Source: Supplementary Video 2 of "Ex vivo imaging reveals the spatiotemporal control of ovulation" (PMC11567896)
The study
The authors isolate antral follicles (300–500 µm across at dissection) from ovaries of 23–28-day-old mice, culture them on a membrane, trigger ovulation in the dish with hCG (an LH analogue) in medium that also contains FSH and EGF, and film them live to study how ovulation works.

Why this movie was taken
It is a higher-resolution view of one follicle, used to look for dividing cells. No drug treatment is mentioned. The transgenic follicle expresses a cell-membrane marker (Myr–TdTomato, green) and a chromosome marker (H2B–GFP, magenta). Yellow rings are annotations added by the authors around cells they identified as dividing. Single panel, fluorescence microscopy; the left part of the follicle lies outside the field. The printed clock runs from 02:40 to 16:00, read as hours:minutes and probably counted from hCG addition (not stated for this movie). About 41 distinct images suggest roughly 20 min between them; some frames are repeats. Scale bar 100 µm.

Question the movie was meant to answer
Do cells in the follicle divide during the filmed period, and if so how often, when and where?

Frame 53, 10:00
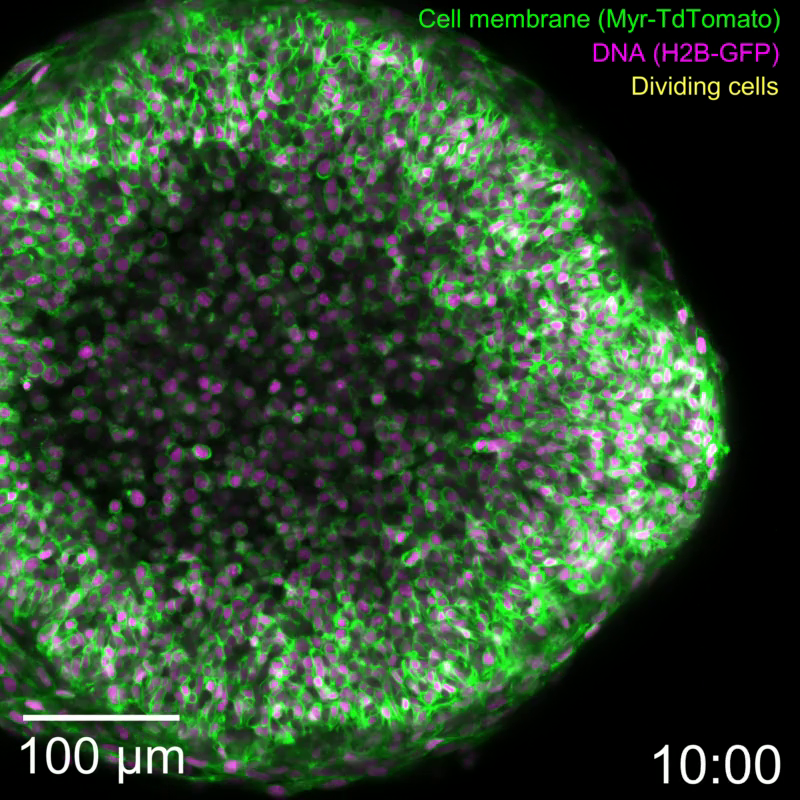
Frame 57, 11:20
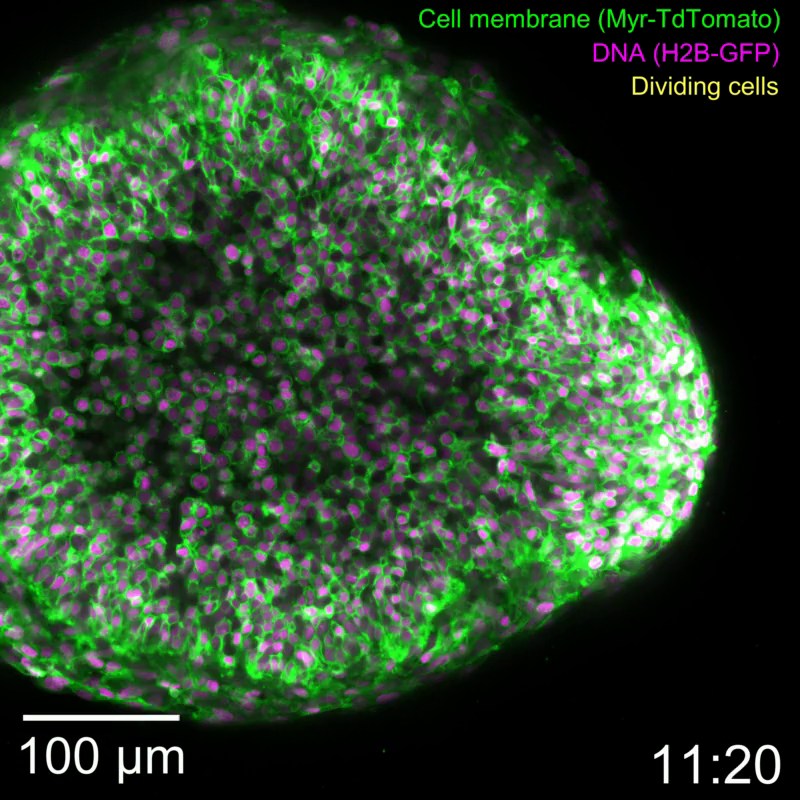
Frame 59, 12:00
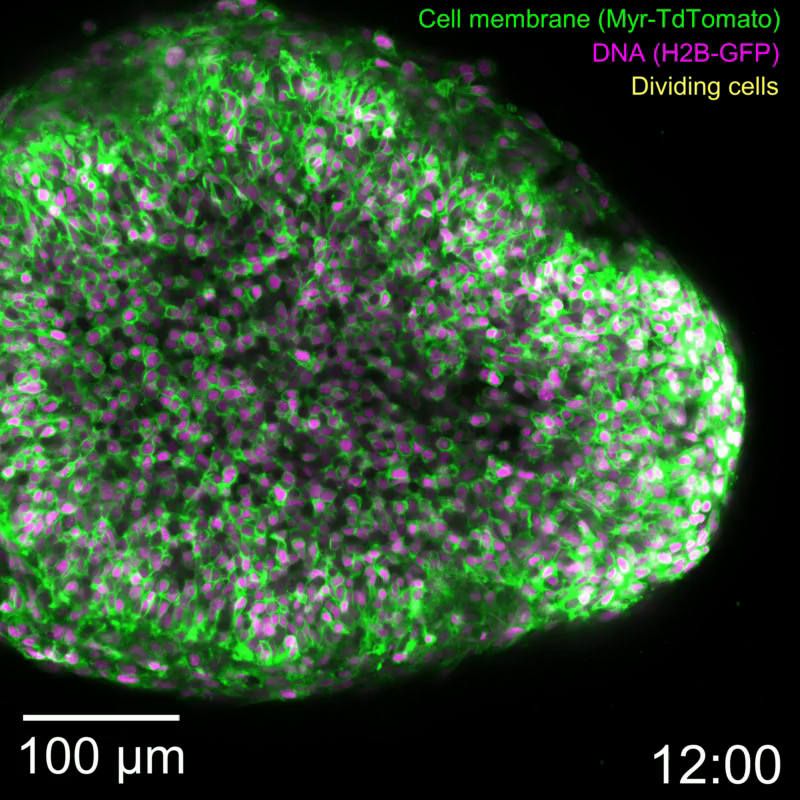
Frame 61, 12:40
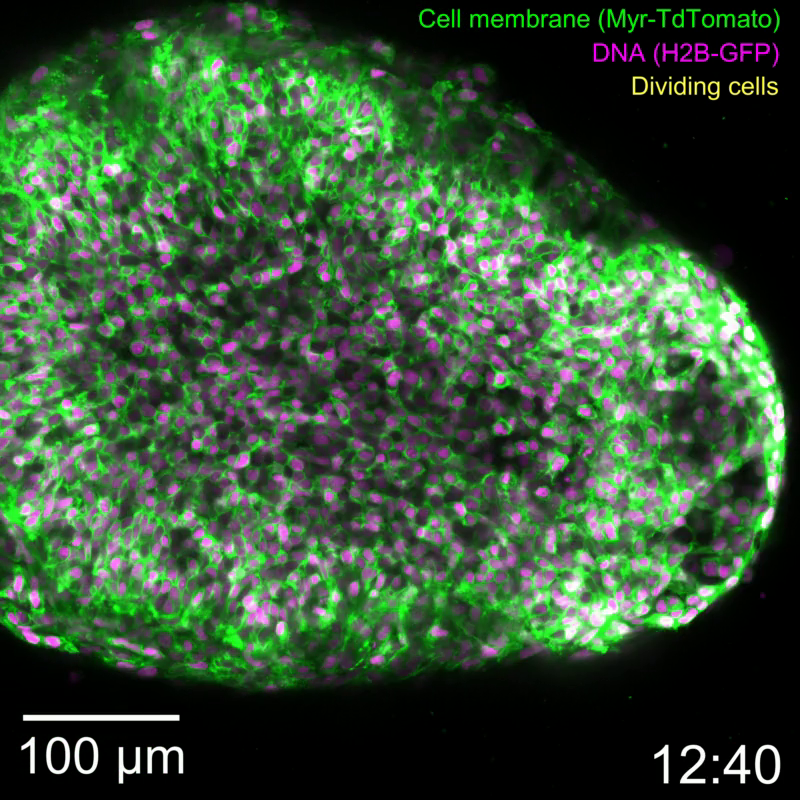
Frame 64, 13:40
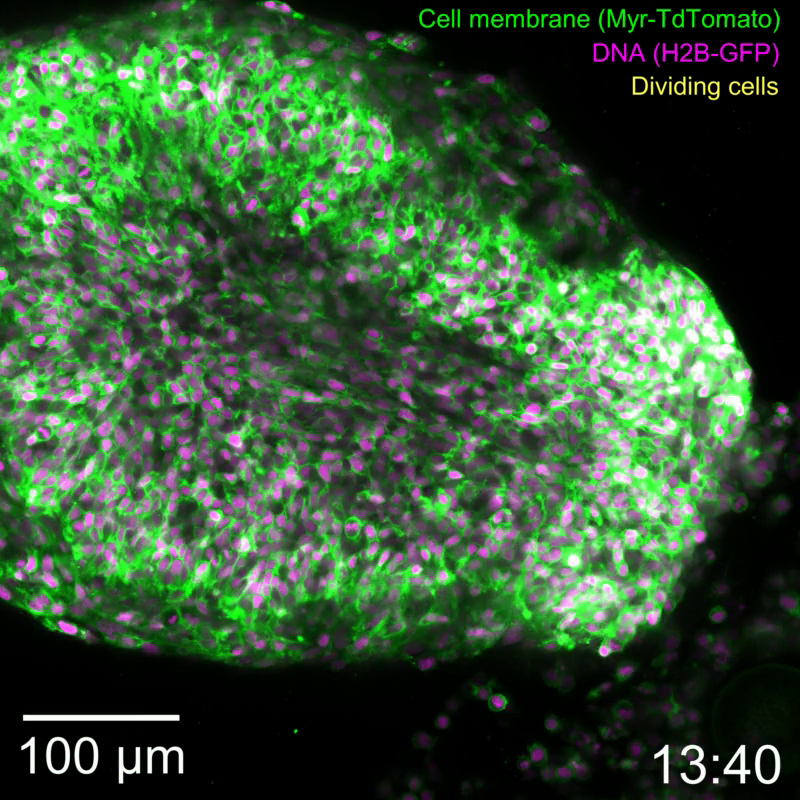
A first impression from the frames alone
The dome fails from the inside out: cells part and pockets merge before the wall opens. Seen: small gaps at 12:20, wider pockets crossed by stretched cells at 12:40 under a wall of one or two flattened layers, merged spaces holding rounded cells at 13:00, and the lower dome wall gone at 13:20. The layers separate while the outer film is still continuous in this plane. Inference: pressurised fluid or expanding matrix may split the layers, like a blister, with proteolysis and loss of cell contacts as alternatives. A delamination step of about 40 min before opening is a specific mechanical sequence not given in the background.

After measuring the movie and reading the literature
Follicle dome hollows out before its wall opens
In one filmed mouse follicle, spaces appeared and merged inside the bulging tip 20 to 40 minutes before the outer skin visibly opened in the imaged slice, but other follicles of the same study ruptured without such separate pockets, and what filled them was not tested.

What could not be tested comes first. No z-stack, tracer, pressure reading or fast imaging exists for this follicle, so whether the pockets are sealed, what fills them and what drives them are open. None of the three other movies repeats the separate pockets.

When a mouse follicle ovulates in a dish, its thinnest side bulges into a dome and opens. The first reader saw the dome fail from inside outward, and in this one follicle the pixels bear that out. Up to 12:00 the dome is packed with cells apart from a few slits. At 12:20 dark spaces total about 850 µm2; at 12:40 there are eight, about 3,000 µm2, crossed by stretched cells under a wall one or two flattened cells thick. A cruder count shows the rise only at 12:40. At 13:00 they have merged and hold rounded cells; at 13:20 the lower wall is gone. No plane jump, focus loss or repeated frame explains this.

Two details change. The first spaces lie within the granulosa and reach the outer skin only at 12:40. And opening may begin early: a nucleus lies outside at 12:40, and at 13:00 the wall ends in a free flap with cells outside.

In a second follicle with dextran in the antrum, tracer moves into the wall between about 10:45 and 10:58 while the outside is at baseline, and forms a bright crescent as the first leak shows at 11:11. That favours fluid advancing from within, but deeper bands brighten together, so approach of the antrum as the wall thins explains at least part. Video 1 and Fig. 4a show a thin wall directly over the antrum, without pockets. An antral tongue entering an off-centre section is therefore a strong rival.

The paper reports wall thinning, fluid passing between wall cells before cells burst out, and gaps growing with stretch. It does not, in what I read, describe merging pockets, though Extended Data Fig. 8g shows pockets in a control just opening and in one MMP2/9-inhibited follicle with an apparently closed wall. That is a lead from one still. Separate pockets thus appear in 3 of 6 follicles viewed.

Open papers give the mechanical setting but not this sequence; older electron microscopy of the apex could not be opened. I judge the observation real in one follicle, the blister reading only partly supported, and the result a finer-grained case of known fluid-then-cell rupture. Fast z-stacks of dextran-injected follicles, with and without SB-3CT, would decide.

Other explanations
A. Off-centre section (about 30%): a tongue of antrum or cumulus enters the plane and looks like islands. For: oocyte only a faint blob early, rounded separated cells in the pockets, unusually thick wall behind the dome, imaging planes 30 µm apart, and thin wall directly over the antrum in Video 1, Video 3 and Fig. 4a. Against: several pockets crossed by stretched strands, no registration jump, similar pockets in two stills. Not excluded.
B. Pockets already communicate with the outside out of plane at 12:20-12:40 (about 35%, can be true together with the main reading or A). For: nucleus outside at 12:40; the paper's fluid rupture comes 63.9 ± 29.4 min before egg release. Against: outer film unbroken in plane at 12:20 and 12:40. This is the first reader's own refutation condition and remains open.
C. Cell death or loss of adhesion without pressure (about 15%). For: small bright nuclear fragments at 13:00; another group reports dead-cell pockets on the ruptured side 48 h later. Against: most pocket cells have whole nuclei.
D. Display or focus artefact (under 3%).

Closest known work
Nearest: PMC11567896 (the source, opened). Same: wall thinning, fluid entering and crossing the wall before cells, gaps growing. Left as new: only the timed sequence of pockets merging inside the dome before the visible opening, in 1 follicle.
PMC12744267 (passages read): mouse ex vivo pressure, antrum expansion, wall thinning, wall stress peaking at 8-11 h; no pocket sequence in those passages. It cites Martin and Talbot 1987 (hamster rupture site) and Espey 1967 (rabbit apex), the likeliest earlier descriptions; neither could be opened, so novelty is not secured.
PMC11500180 (passages): later cell death on the ruptured side. PMC11434234 (passages): mural layer stiffens and stays behind. PMC13271095 (passages): granulosa migration; no rupture detail found.

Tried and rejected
First void count mixed shoulder shadows and edge fall-off with pockets and showed no clear rise at 12:20 (697 at 12:00, 904 at 12:20, 2,150 at 12:40, against 898-1,646 at 09:00-11:40); depth-gated counts replaced it. So the 12:20 onset depends on the measure, while 12:40 stands out in both. The outside-cell detector gave 0 at 12:40 and missed the nucleus visible by eye; its 28 pixels at 12:20 are consistent with the debris specks in a check. Raw red in Video 3 was unusable because cells are also red; red minus the brighter other channel was used. A section jump was tested and not found. Six searches found no open description of the pockets.

